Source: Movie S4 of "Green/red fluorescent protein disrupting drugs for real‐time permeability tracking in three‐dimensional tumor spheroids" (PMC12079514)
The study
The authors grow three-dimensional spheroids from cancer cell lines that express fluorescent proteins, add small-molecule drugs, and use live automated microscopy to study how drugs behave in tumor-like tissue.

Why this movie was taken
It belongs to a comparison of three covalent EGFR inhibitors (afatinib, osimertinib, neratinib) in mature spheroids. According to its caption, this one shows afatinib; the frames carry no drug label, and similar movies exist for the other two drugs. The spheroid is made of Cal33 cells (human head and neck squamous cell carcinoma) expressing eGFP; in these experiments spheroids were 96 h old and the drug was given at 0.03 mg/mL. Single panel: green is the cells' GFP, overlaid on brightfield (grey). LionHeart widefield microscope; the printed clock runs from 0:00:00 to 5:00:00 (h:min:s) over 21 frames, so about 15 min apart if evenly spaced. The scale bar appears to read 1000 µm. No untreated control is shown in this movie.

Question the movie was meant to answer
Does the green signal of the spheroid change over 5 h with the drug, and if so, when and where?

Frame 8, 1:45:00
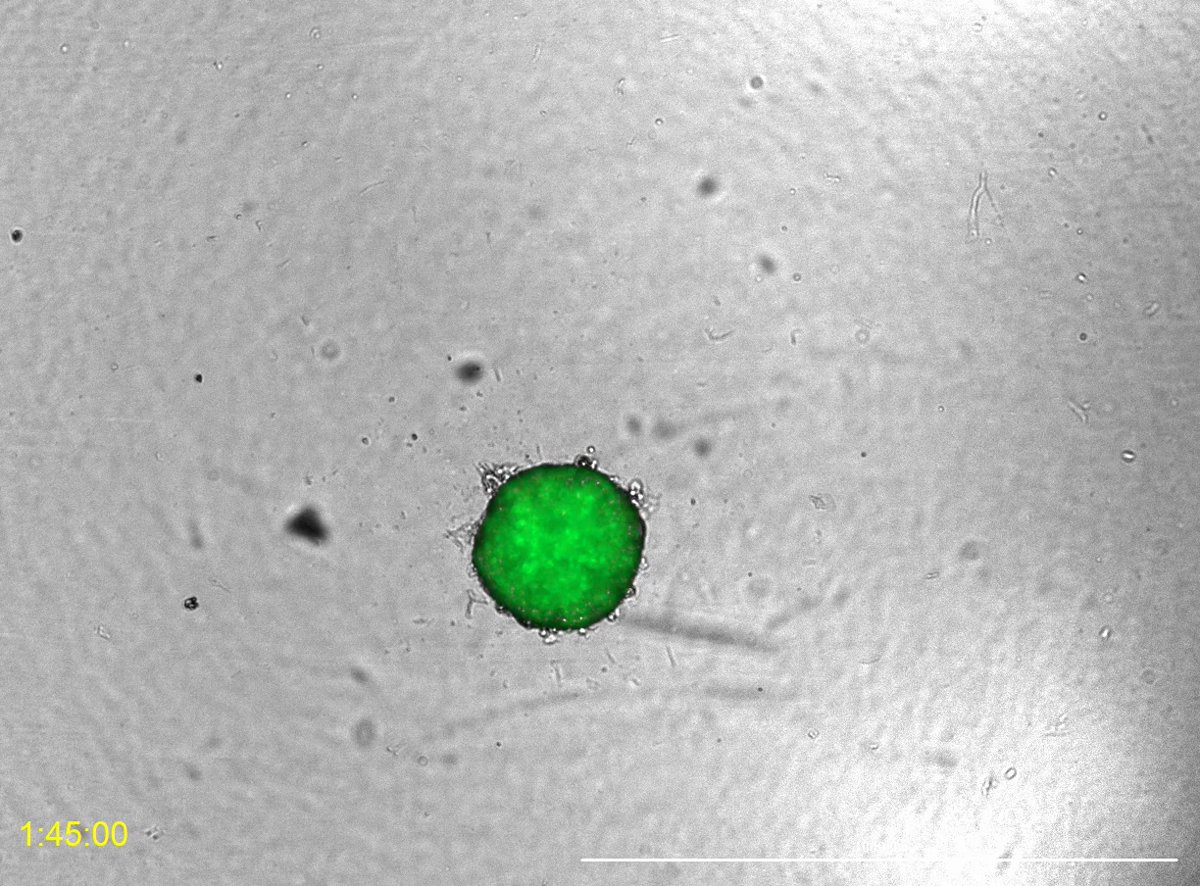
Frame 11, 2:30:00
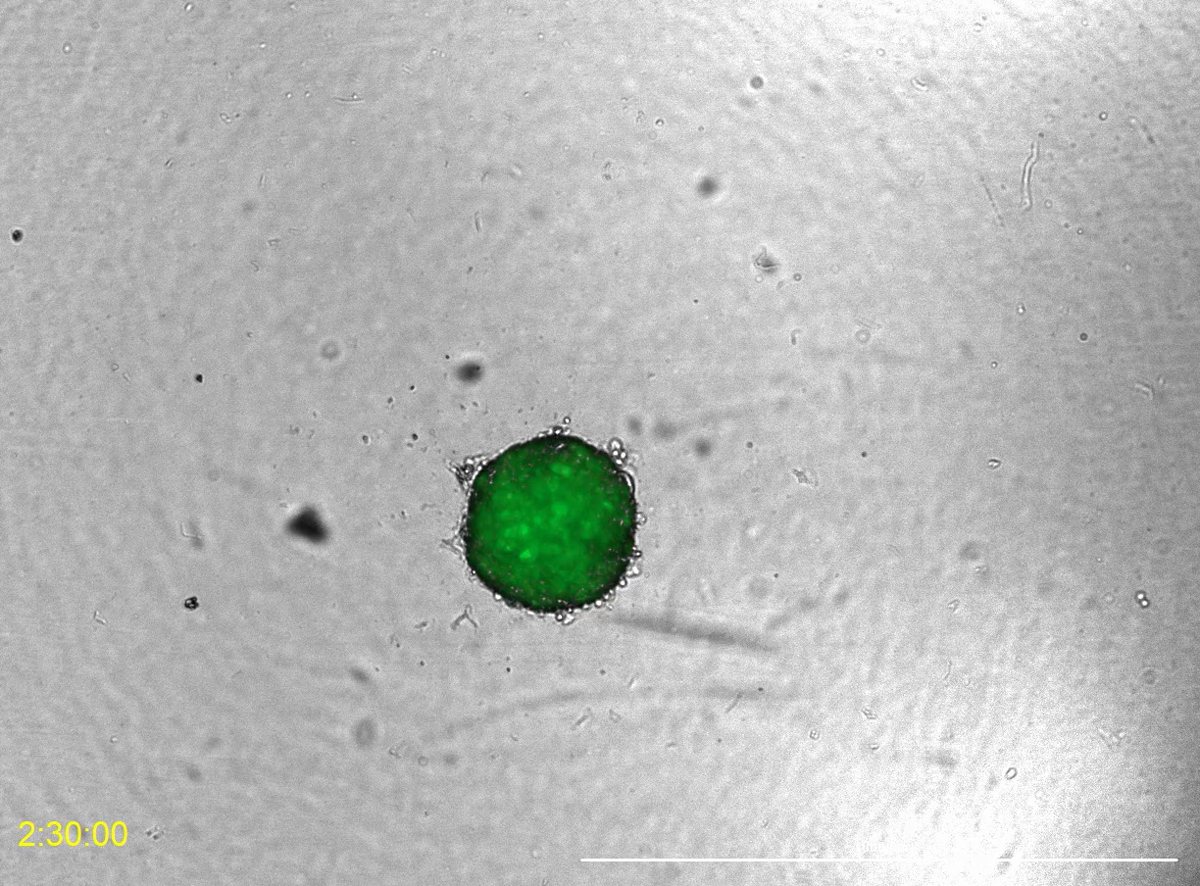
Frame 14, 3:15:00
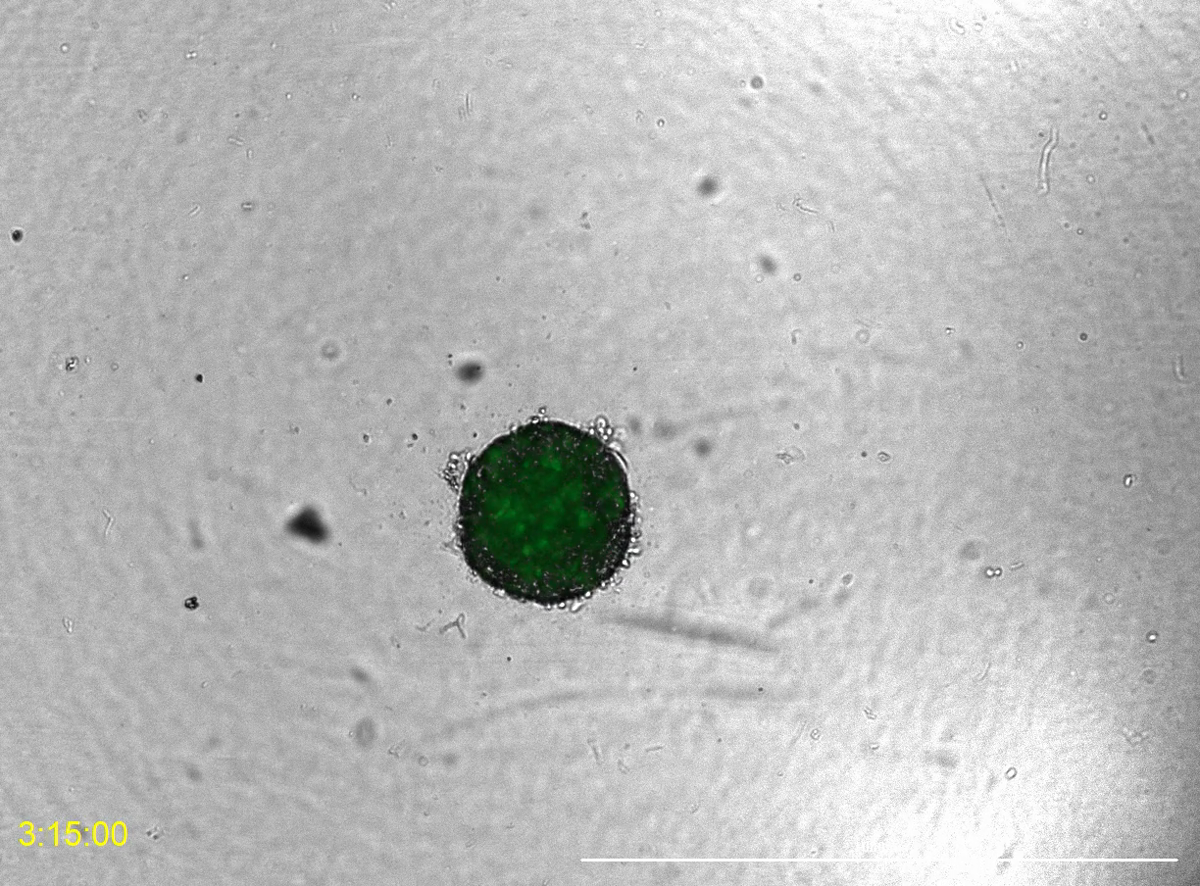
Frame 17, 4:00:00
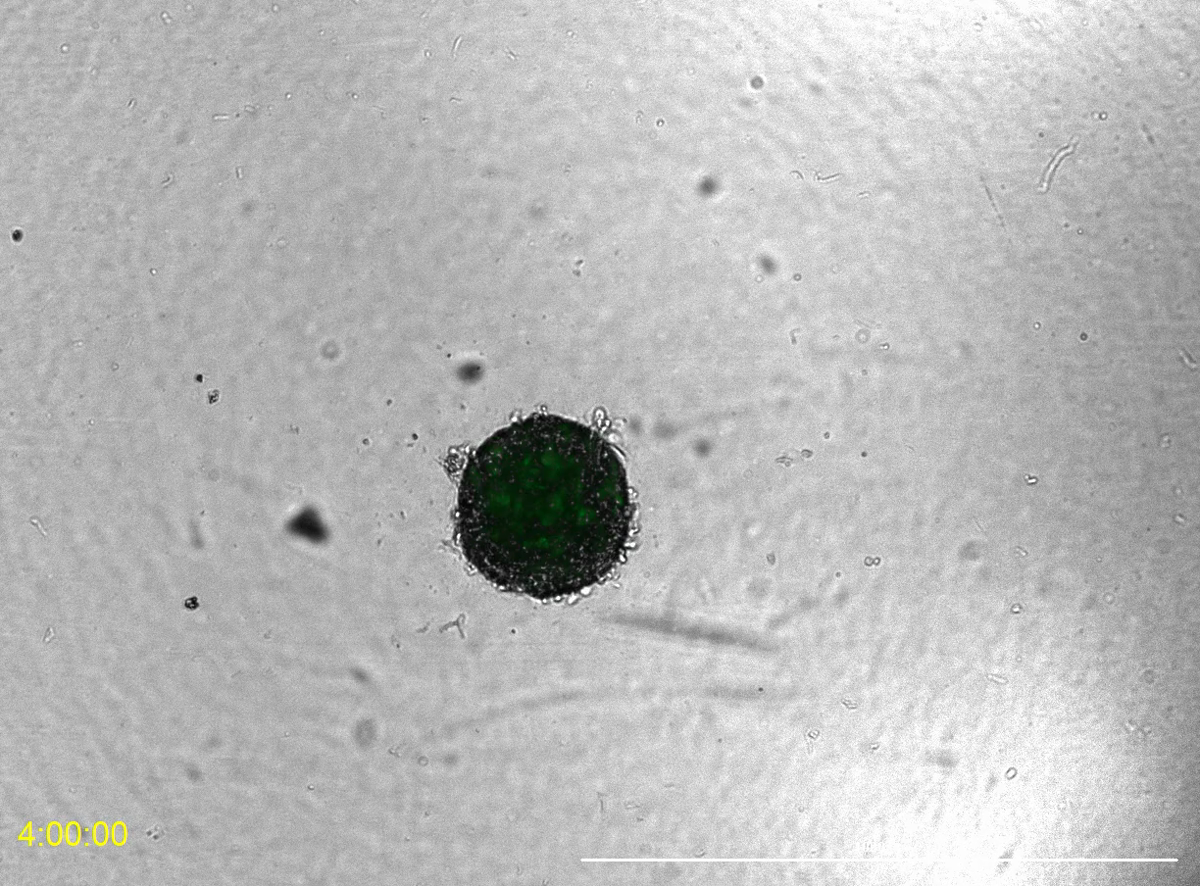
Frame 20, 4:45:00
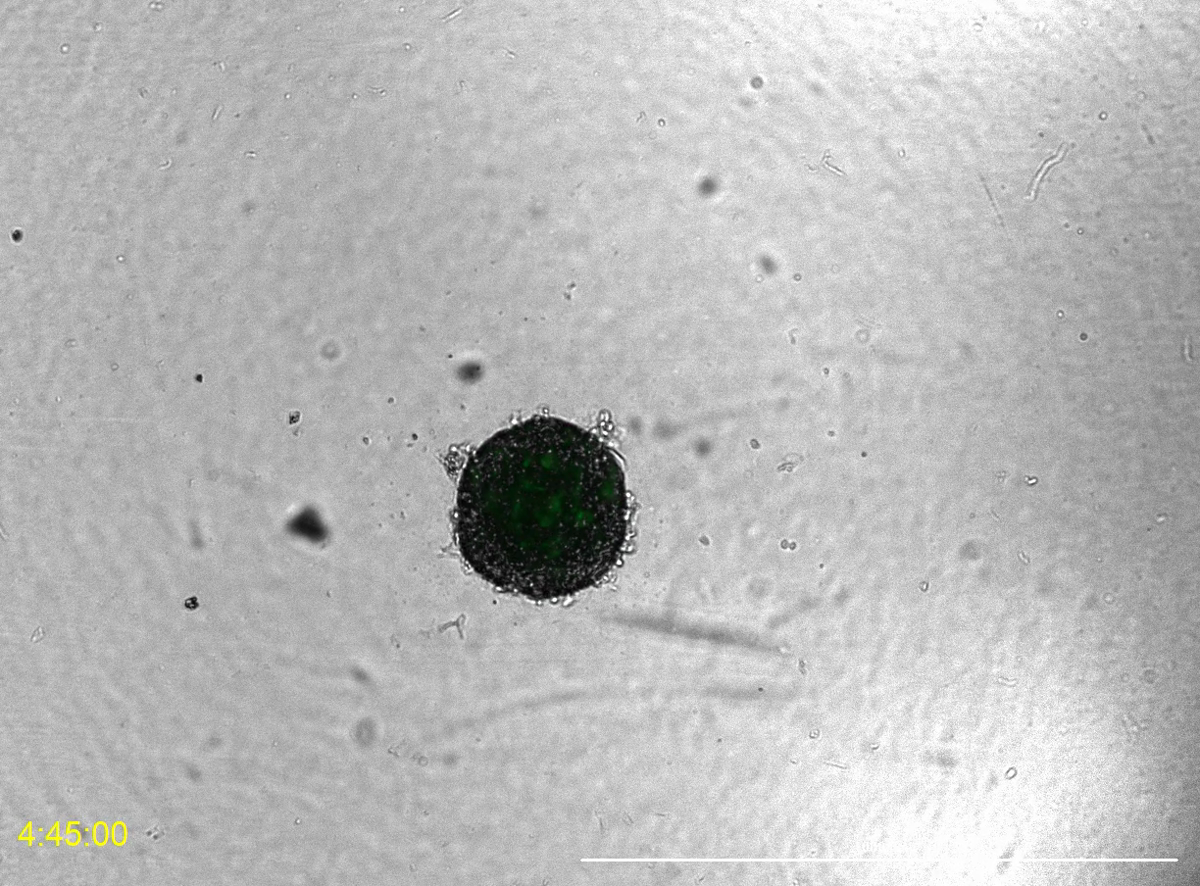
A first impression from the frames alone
After a delay of about 1:45, cells lose GFP at all depths together, without a clear inward front. Seen in this movie and recorded in the notes: GFP is nearly stable until about 1:45, then most of it is lost over roughly two hours, and rim and centre keep similar fractions in the GFP-only recording. The dark rim of the overlay is mostly brightfield grain over weak GFP. The neratinib recordings described in the notes show an inward front on the same microscope. Inference: afatinib may spread through the tissue faster than it injures cells, so the clock is set by a slow step inside each cell (lysosomal loading, loss of ion balance) and not by penetration. Two covalent inhibitors of one target would then differ in transport relative to killing time. With one spheroid per drug and no vehicle control, this remains tentative.

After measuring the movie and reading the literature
Afatinib dims one tumour ball evenly, after delay
In one tumour-cell ball given afatinib, the green signal stayed nearly steady for about 1.75 hours and then faded almost together at rim and centre, whereas one ball given neratinib dimmed from the outside in; a slow step inside the cells may explain the difference, but this is untested.

The tests that would settle the cause could not be run: optical sections, drug measurement, varied size or dose, and a death dye. One available monolayer result contradicts the reading offered here, and counts are small.

A drug that soaks slowly into a ball of cells should strike the rim first. In the one neratinib spheroid filmed it does: half-loss comes at 0.65 h in the outer shell and 2.46 h at the centre. In the one Cal33 spheroid filmed with afatinib it does not. GFP is flat until about 1:30, about 5% down at 1:45, and then falls by roughly 90%, with half-loss at 2.7-2.8 h in all eight projected shells. The paper's two-spheroid radial plot agrees. The first reader's observation holds, with limits: the rim leads slightly, about 0.24 h early and 0.1 h at half-loss, and widefield could hide a real surface-to-centre lag of up to about an hour. 'All depths' is therefore too strong. Bleaching and vehicle are unlikely, since control Cal33 spheroids stay bright.

A second afatinib spheroid, RFP cancer cells around 3T3 fibroblasts, also has a delay and no inward front, but its outer ring fades last and its green core does not fade below its start. It supports 'no inward front' only, not even loss.

Why the delay? In flat Cal33 layers, where there is nothing to penetrate, afatinib needs about 4.5 h to halve GFP while neratinib leaves about 40% at half an hour. Tissue depth is thus not needed to explain afatinib's delay. I infer that a slow step in the cells mainly sets it. Against this, Hoechst-stained layers keep only about 10% GFP after 2 h of afatinib; the spheroid fades faster than the flat layer, which a fixed cell clock does not predict; and 3T3 cores resist afatinib, so entry may be limited in co-cultures. Lysosomal loading and ion loss are speculation; cysteine attack on GFP and leak from dying cells are equally open. A 5% swelling during the loss fits injury but does not prove it.

The paper plots the pattern and reads it as a slower penetration profile, while conceding that cytotoxicity may contribute. Its supplementary pictures could not be displayed. The balance of transport and uptake is a known idea. What is left as new is the per-depth timing and the caution that, in these spheroids, afatinib's fading time may not measure penetration.

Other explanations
1. Front hidden by widefield blur (about 25%). In my projection model a real surface-to-centre lag of 0.5 h, or about 1 h with strong light loss, gives only 0.1-0.2 h projected difference, close to what was measured. So a lag under about 1 h is not excluded. Against a large one: the same optics show 1.63 h for neratinib, more than the model gave even for a 2 h lag, so the model probably over-blurs.
2. Slow, even drug loading with a threshold: cells everywhere fail once enough drug has accumulated. Not separable from the main explanation here; counted within it.
3. Afatinib loosens the spheroid, then enters everywhere (about 10%). Mild but significant FITC-dextran entry is reported in FaDu, but after 5 h of drug, so its order is unknown.
4. Bleaching, focus or vehicle (under 3%): untreated and DMSO Cal33 spheroids stay bright to 300 min in Fig 4a, untreated flat in Fig 4c. Against ruling this out for S8: DMSO RFP falls to about 60% in Fig 6d.
5. Optical loss from swelling or darkening (under 5%): GFP falls about 90%, radius changes about 5%.

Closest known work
PMC12079514 (source, opened) is nearest: it plots the same near-even afatinib profile and names the neratinib ring. Left as new: per-depth loss times, the size of the difference (about 0.1 against 1.6 h) and the reading that afatinib's time need not measure penetration. PMC7779838 (opened in passages) is the nearest other paper: payload penetration in spheroids set by the balance of tissue transport and cell uptake, with a damage marker and a Damkohler number; same concept, different drug, no live depth timing. PMC6678652 (not opened, search abstract): afatinib is an ABCG2 substrate; no spheroids. PMC12839298 (not opened, search abstract): afatinib in ovarian spheroids. Seven searches of open titles and abstracts found no paper giving afatinib's loss time against depth; absence there is weak evidence.

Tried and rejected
Overlay movie for rim measurements: rejected, because brightfield grain darkens the rim; GFP-only S3 was used. Frame 1 as baseline: rejected, brighter and partly saturated. Projection model to exclude any front: failed to exclude lags under about 1 h. Sector bootstrap of the rim-centre lag stopped with an error, so there is no confidence interval. S8 as a full replicate: rejected, different cells and reporter, outer ring last, core not fading; its outermost shell includes halo. 2D times as clean proof: rejected, Figs 2b and 2d disagree.

